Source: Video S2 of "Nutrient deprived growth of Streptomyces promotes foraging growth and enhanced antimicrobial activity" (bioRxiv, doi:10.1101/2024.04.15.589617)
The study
The authors grow the filamentous soil bacterium Streptomyces coelicolor and related species on rich and nutrient-poor agar media, and compare colony form, genome, secreted products and activity against other microbes.

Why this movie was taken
It follows S. coelicolor on FAM, a minimal medium with ammonium sulfate as nitrogen source and agar as the only carbon source (no glucose or asparagine). Other movies show addition of glucose or tryptone; none is listed for this one. It is a single-panel, macroscopic view of a Petri dish in ordinary light, with no fluorescent marker. A Raspberry Pi camera with a 10x lens imaged the dish at 30°C in the dark, with an LED lit only during capture. The lid was treated with detergent and Triton X-100 to reduce droplets. Capture was one frame per hour, but the movie appears to be subsampled. The printed clock is in days (12 d to 52 d), presumably since inoculation. The line drawn by hand is a ruler marked (cm); its long marks appear to be 1 cm apart. The exact strain is not stated for this movie.

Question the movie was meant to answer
How do the size, outline and appearance of a colony on this medium change, if at all, over several weeks?

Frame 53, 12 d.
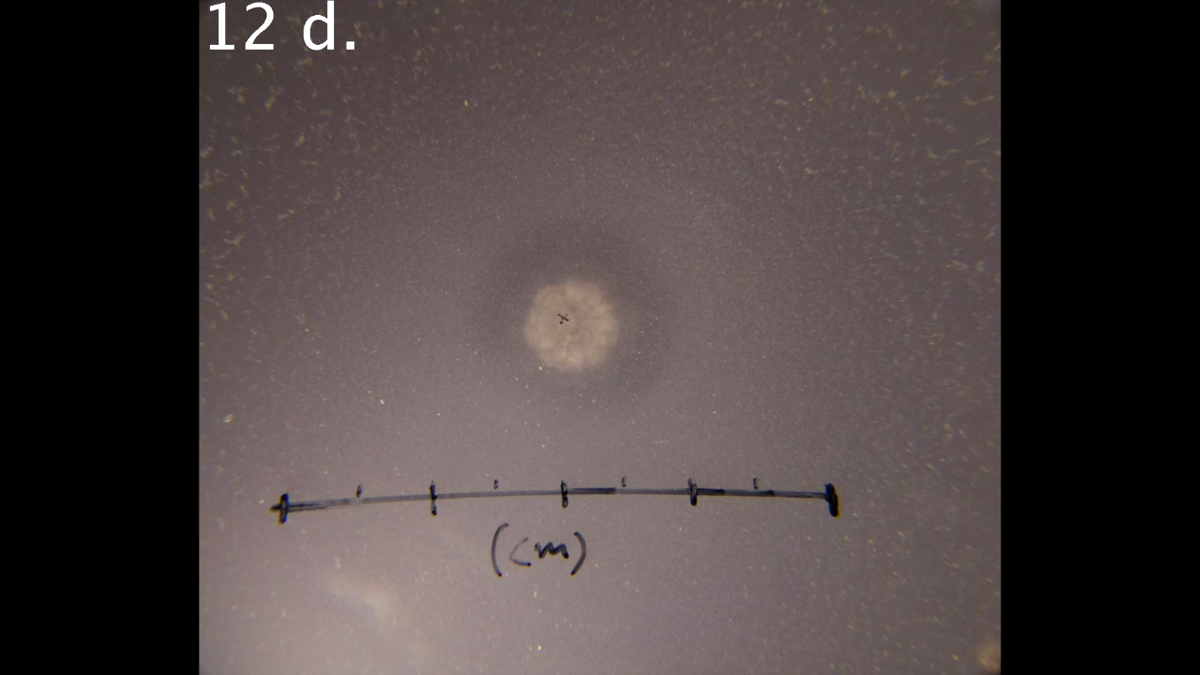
A Streptomyces colony is a mycelium of branching hyphae that lengthen at their tips, with new branches filling in behind the advancing edge. Part of it penetrates the agar, and in a mature colony other hyphae rise into the air and divide into spores. Here the agar is both support and the only carbon source. S. coelicolor is known to secrete agarases such as DagA, which cut the polymer into small sugars that hyphae can import; glucose represses DagA, and this medium contains none. Ammonium supplies nitrogen. The movie therefore tests whether a colony can keep expanding for weeks on food it must digest outside its cells.

At 12 days the colony is established but small, about 0.7 cm across by the ruler, or roughly 0.3 mm of radial advance per day if it started from a point at day 0. Its dense, pale mycelium has a gently scalloped edge and faint radial sectors, suggesting that neighbouring groups of hyphae advance at slightly different rates. No pigmented antibiotic is evident, and spores cannot be resolved. A darker zone about 1.6 cm wide surrounds the colony, probably agar altered by diffusing agarase, although uneven lighting could contribute.

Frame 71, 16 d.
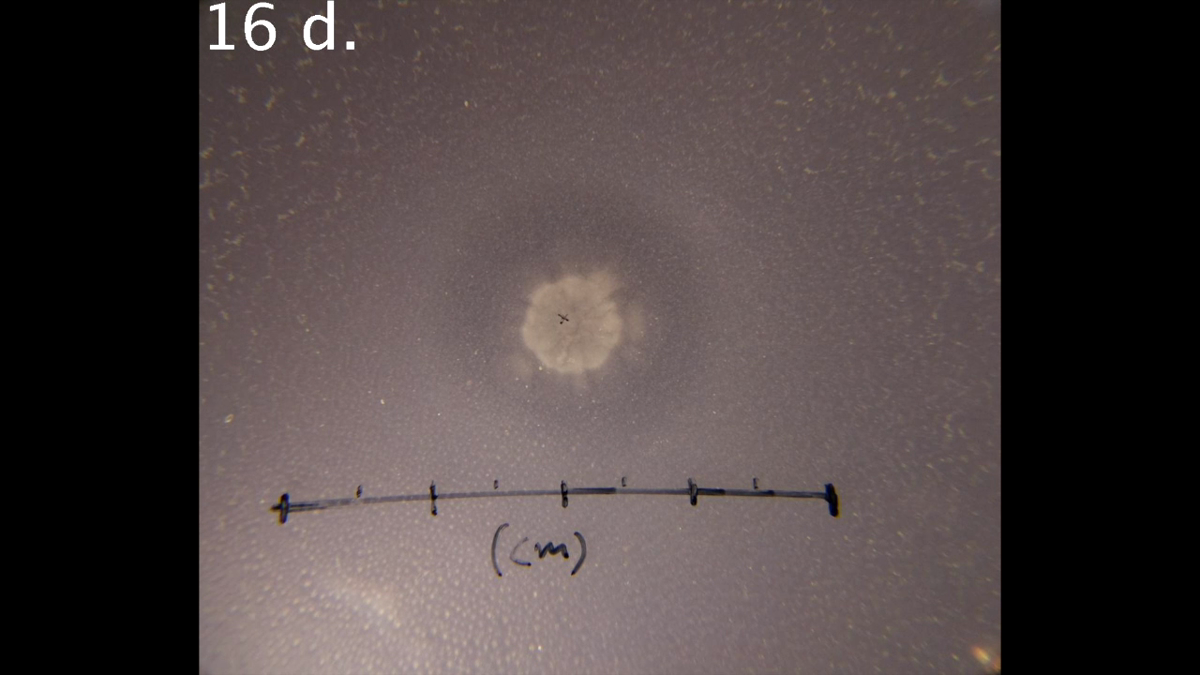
The colony has shifted from even spread of its margin to patchy outgrowth. Its compact body widened only from about 0.70 to 0.75 cm, under 0.1 mm of radial advance per day and slower than its earlier average, while its lobes became more distinct. From about day 13 to 14, faint hazy patches appeared beyond a few parts of the rim and grew denser through day 16, the farthest reaching 1 to 2 mm out. These are probably sparse hyphae exploring the surface or agar and then branching to fill in, ahead of the crowded front. Why only some sites do this is unclear: local differences in released sugar or genetic variants, which are common in S. coelicolor, are both possible, and secreted material could add to the haze.

The surrounding dark zone widened from about 1.6 to 2.1 cm, which makes uneven lighting a weak explanation and favours agar altered by a diffusing product, plausibly agarase. Agar digestion therefore probably runs ahead of the mycelium.

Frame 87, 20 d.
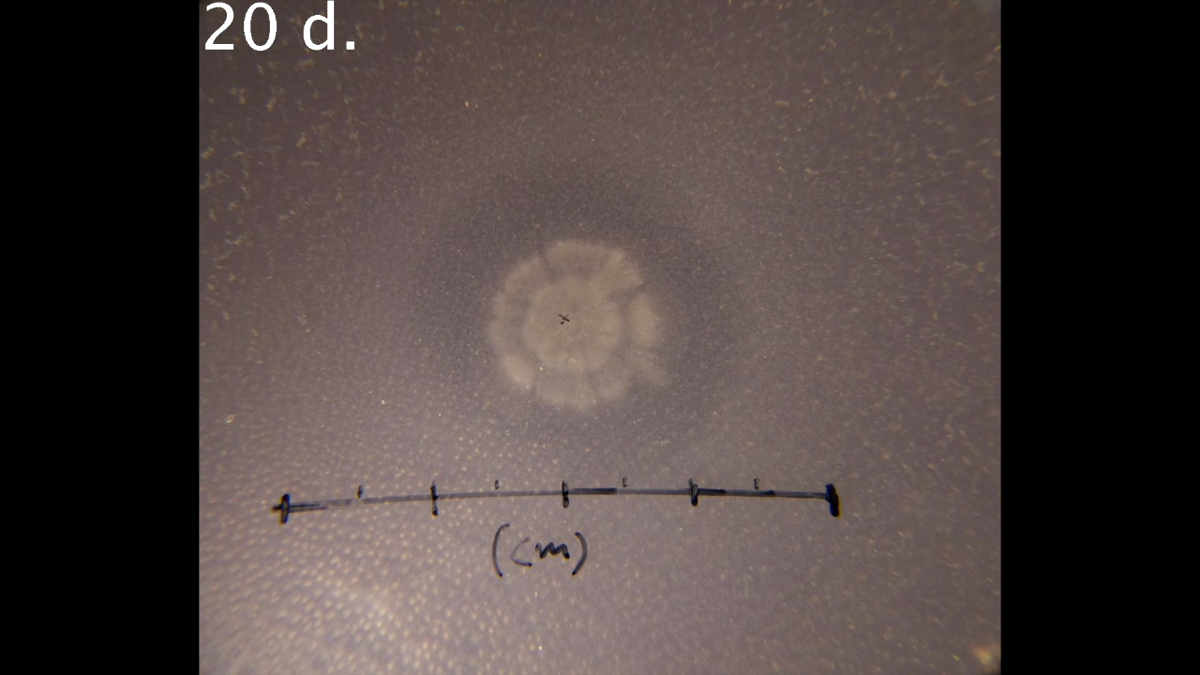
The colony has resumed expansion and built a second ring of mycelium outside its old margin. The scattered outgrowths of day 16 thickened and merged sideways into a nearly continuous band by about day 18 to 19, then gained a sharper edge. The colony is now about 1.3 cm across, while the old scalloped body has stayed near 0.75 cm. Growth is thus concentrated in the outer band, probably by hyphal tips extending outward and branches filling in behind. This makes secreted material alone a weak explanation for the earlier haze, and outgrowth around almost the whole rim argues against a few rare variants.

Dark radial clefts separate the new lobes, several continuing from notches in the old margin, so neighbouring groups of hyphae apparently still advance as distinct sectors. The altered agar zone reaches roughly 2.4 cm, so it still leads the new margin by about 6 mm and has moved out together with the mycelium. Possibly the slow phase let digestion products accumulate outside the rim, which then fed this advance.

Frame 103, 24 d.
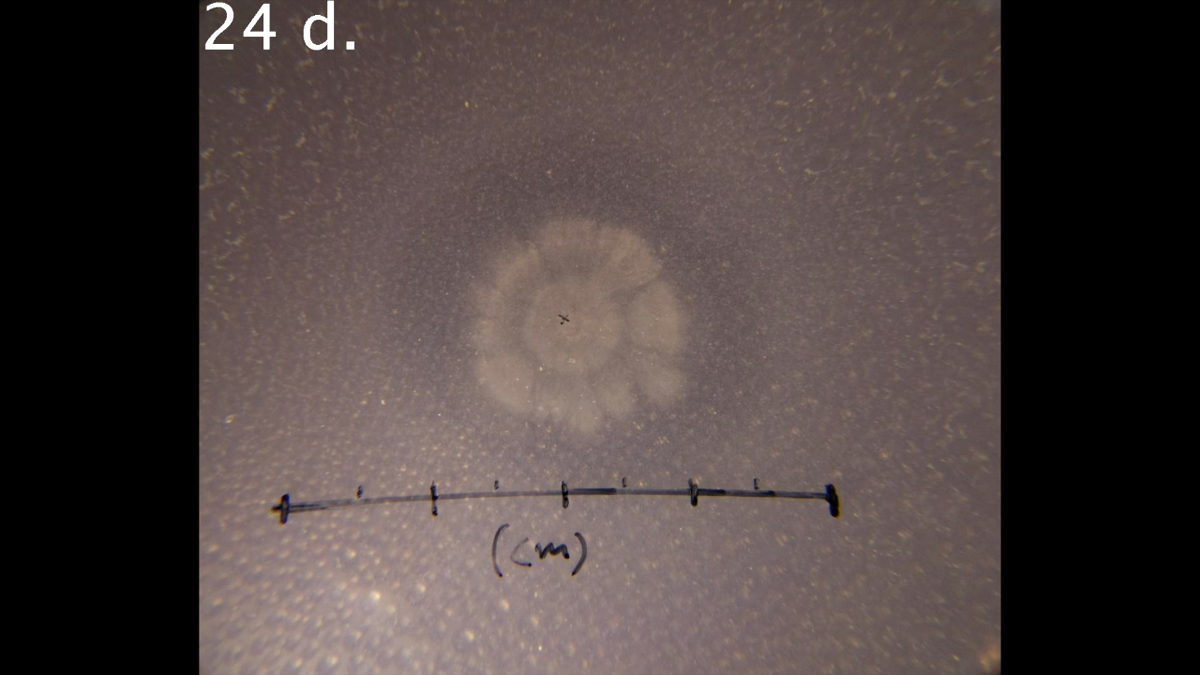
The colony keeps expanding at its outer rim, widening from about 1.3 to 1.6 cm, or roughly 0.4 mm of radial advance per day, while the old central body stays near 0.75 cm and has begun to dim. The advance is not synchronous: lobes on the side nearest the ruler and beside it move out first, while the opposite flank holds a sharp margin until about day 22 to 23, then sends out a hazy fringe. By day 24 much of the rim is diffuse again. This repeats the earlier pattern on a smaller scale, probably sparse leading hyphae followed by branching that fills in behind them, and suggests that each sector responds to its own local conditions.

Lobes have broadened and some clefts between them are fainter, though the deepest persists, so neighbouring sectors are filling in unevenly. The altered agar zone now reaches 2.7 to 2.8 cm, about 6 mm beyond the rim on every side that can be measured, the same lead as on day 20. A zone that moves out with the mycelium fits continued agarase secretion near the front without proving it.

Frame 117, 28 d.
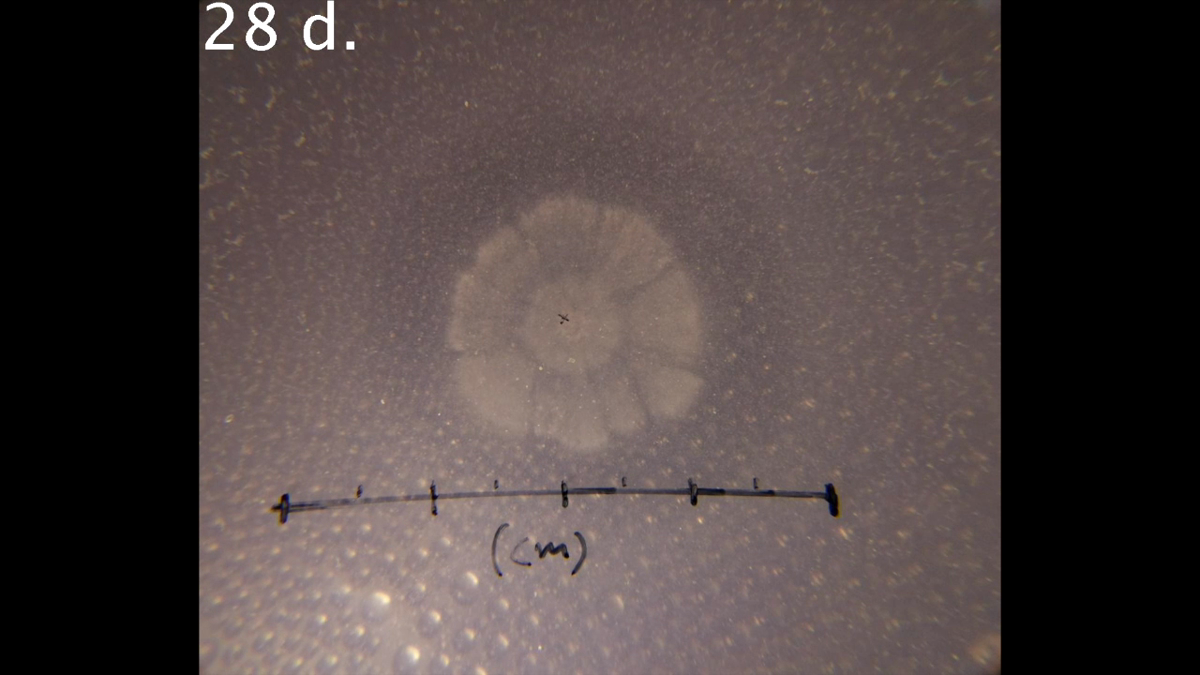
The colony keeps growing at a nearly constant pace, widening from about 1.65 to 1.95 cm, again close to 0.4 mm of radial advance per day. The late flank, opposite the lobes that led earlier, has caught up in speed, gaining about 1.5 mm like the far margin, while a leading lobe toward the ruler slows to little more than 1 mm, so the outline becomes rounder. The flank's hazy fringe thickens by about day 26, and much of the rim is crisper by day 28. This supports sparse leading hyphae followed by branching behind them.

The sectors now form broad wedges separated by narrow clefts that lengthen with the front. My remark that clefts were fading was premature: several are sharper, so neighbouring hyphal groups meet without fully merging, possibly because they deplete the same released sugars or avoid each other.

Sustained expansion implies that food still reaches the rim. The altered agar zone is now about 3.1 cm wide and still leads the mycelium by about 6 mm. No clear pigment appears.

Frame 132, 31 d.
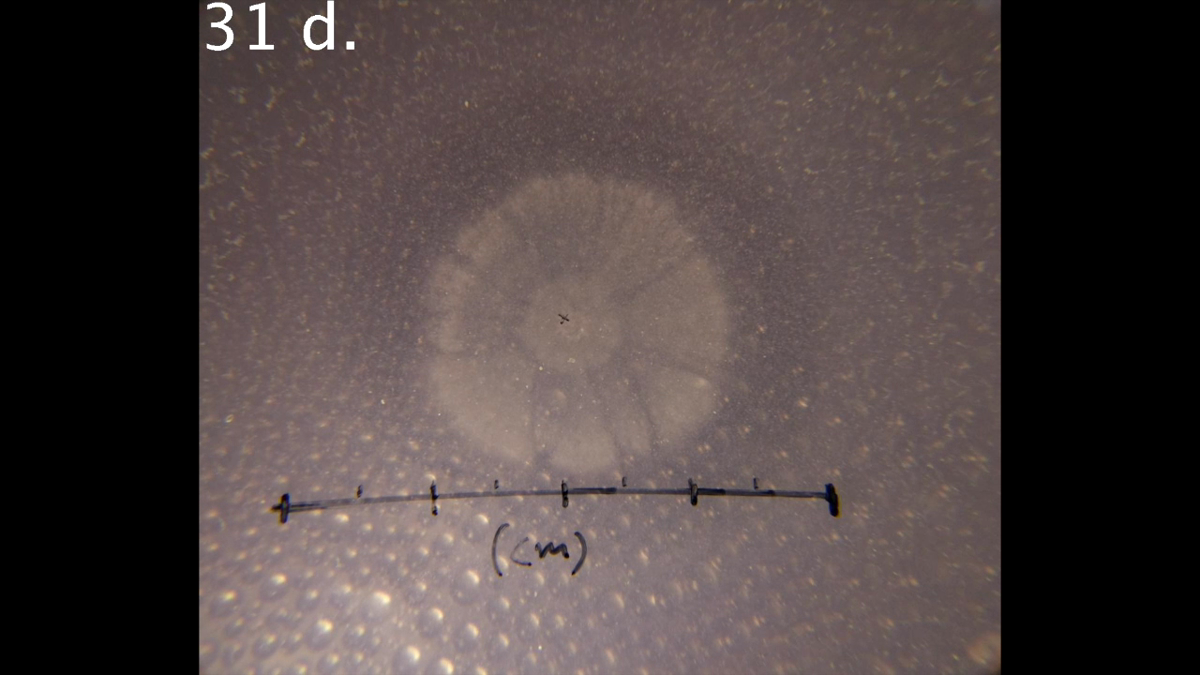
The colony keeps digesting its way outward, widening from about 1.95 to 2.3 cm. That is roughly 0.5 mm of radial advance per day, slightly faster than before. The old central body stays near 0.75 cm, so growth still belongs to the outer mycelium.

The flank that had a crisp edge on day 28 sends a hazy fringe past it from about day 30, leaving the former edge as a denser line inside the colony. This again fits sparse leading hyphae, with branching filling in later. The opposite side moves out similarly, by about 2 mm.

Several notches are now bridged at the rim, while their clefts persist further in. Hyphal groups can therefore close over a gap at the front without filling the older mycelium, where food is probably depleted; this qualifies my idea that sectors avoid each other. Finer radial ridges now divide the rim farthest from the ruler. The altered agar has widened to about 3.5 cm and keeps its lead of 6 to 7 mm. Material diffusing only from the old centre should slow with distance, so this steady lead suggests that the altering product is released near the moving rim.

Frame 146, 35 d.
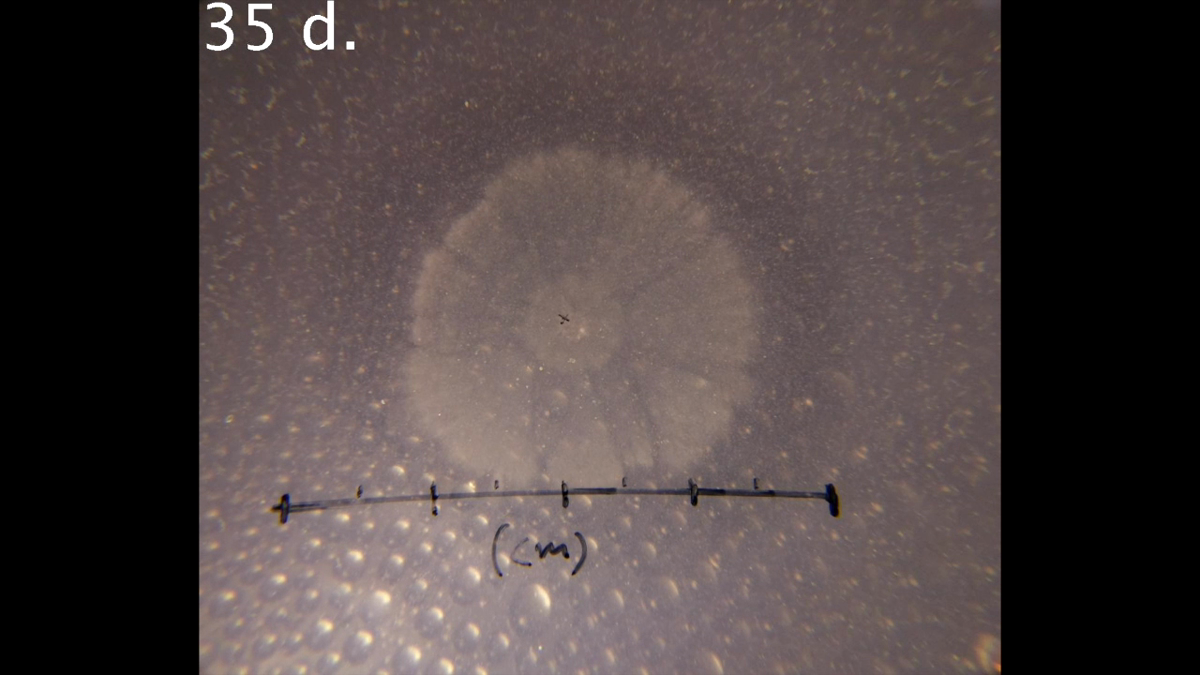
The colony keeps growing from its rim, widening from about 2.3 to 2.6 cm, or 0.4 to 0.5 mm of radial advance per day. Away from one stalled stretch the margin still moves at more than 0.5 mm per day, so the pace has held. The old centre remains near 0.75 cm. A steady radial rate while the circumference grows suggests that only a peripheral belt of hyphae drives expansion, each stretch of front fed mainly by the agar it meets.

Advance is again uneven. The margin farthest from the ruler and one neighbouring flank gain about 2 mm, whereas the short stretch between the far margin and the opposite flank gains only about 1 mm, leaving a flattened shoulder by days 34 to 35. Leading hyphae there may find less released sugar or have stalled temporarily; neither can be tested here. Next to it, notches in the rim have largely filled, which supports lateral branching closing gaps at the front, while the deep clefts nearest the ruler persist in older mycelium.

From about day 32 a pale fleck appears in the oldest mycelium, near the colony's centre, and slowly enlarges, so some local growth or thickening may resume far behind the front. Altered agar still lies 6 to 7 mm ahead, with no clear pigment.

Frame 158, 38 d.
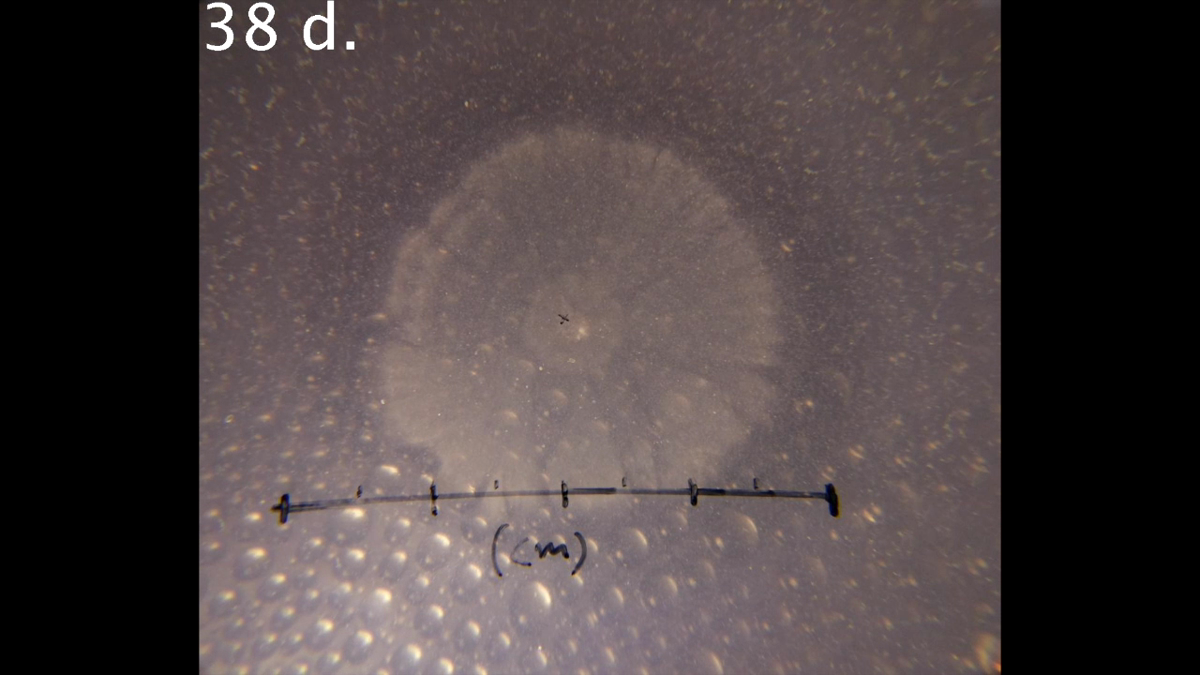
The lagging sector resumes growth, so its stall was temporary. From about day 36, a haze spreads past the flattened shoulder and the neighbouring flank, and by days 37 to 38 it has become an outer band, with the former edge left inside as a denser line. This repeats the earlier cycle, probably sparse leading hyphae followed by branching behind them. The former edge may record a pause in which branches thickened the margin before tips advanced again.

The colony widens from about 2.6 to 3.0 cm, or 0.5 to 0.6 mm of radial advance per day. The flank gains about 2 mm, against roughly 1.5 mm on the far and facing sides, and mycelium now passes beneath the ruler line. Uneven advance also leaves an indentation between that flank and the lobes nearest the ruler.

Clefts there look fainter, but condensation lowers contrast, so infilling is uncertain. At the old centre the pale fleck keeps enlarging, to about 1 mm, and brightens, while the mycelium around it goes on fading. Its gradual growth in one place favours renewed local growth of hyphae over a droplet. Altered agar still lies ahead, consistent with continued digestion.

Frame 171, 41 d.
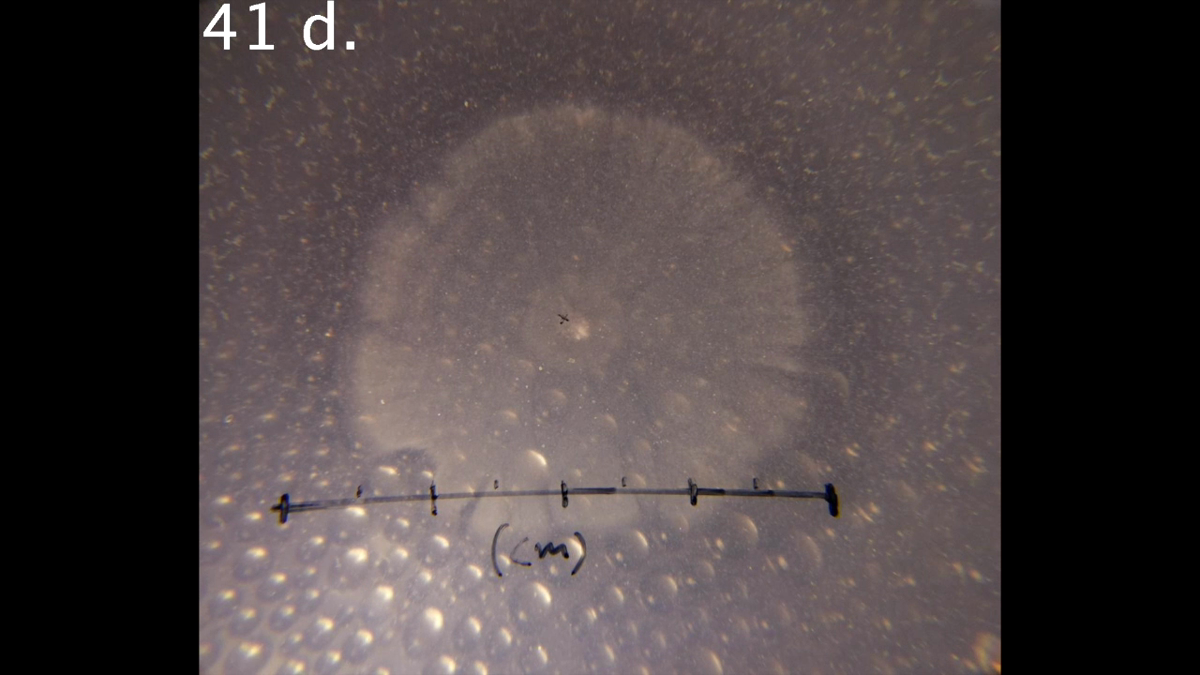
The colony keeps digesting its way outward, widening from about 3.0 to 3.4 cm, or 0.5 to 0.6 mm of radial advance per day, the same pace as in the last interval. Tips at the rim evidently still reach usable sugar after six weeks, and the altered agar still leads them by more than 6 mm.

Both flanks gain about 2 mm, against nearly 2 mm at the far margin. By days 40 to 41 the previously lagging shoulder spreads a new hazy fringe, probably another round of sparse leading hyphae.

Nearest the ruler, two lobes push 1.5 to 2 mm further beneath the line and become denser, with a cleft between them. The indentation beside them persists as the neighbouring flank grows past it, so gaps do not always close: local growth may be limited by depleted sugars, secreted inhibitors or altered agar. Lobes there remain distinct, so the fading clefts at day 38 probably reflected condensation rather than full infilling.

The pale spot at the old centre widens to about 1.4 mm, a compact secondary growth or thickening within mycelium that is otherwise thinning.

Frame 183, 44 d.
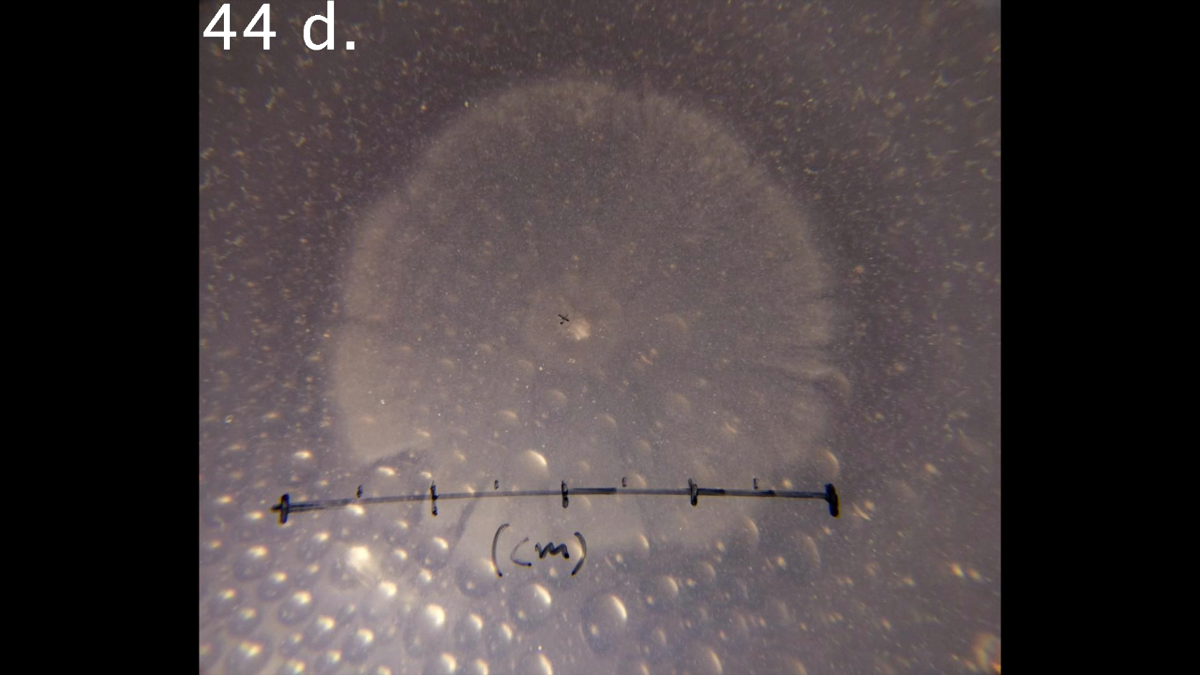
The colony's peripheral hyphae keep expanding, widening the mycelium from about 3.4 to 3.8 cm, or roughly 0.6 mm of radial advance per day. The pace of the past week is maintained, somewhat above the 0.4 mm per day of the fourth week. Agar digestion is probably still supplying the front after more than six weeks.

The flanks and far margin each gain nearly 2 mm. On the lagging shoulder, the hazy fringe of day 41 thickens through patchy lobes into a more continuous band by day 44, although a shallow notch remains. This supports sparse leading hyphae followed by branching, and shows that the shoulder was delayed rather than exhausted.

Beneath the ruler, lobes also advance, and the cleft between two of them lengthens as their fronts move outward. Narrow clefts likewise extend on one flank. Such boundaries probably persist because neighbouring sectors grow outward faster than hyphae cross the gap, with local sugar depletion or inhibitors possibly contributing.

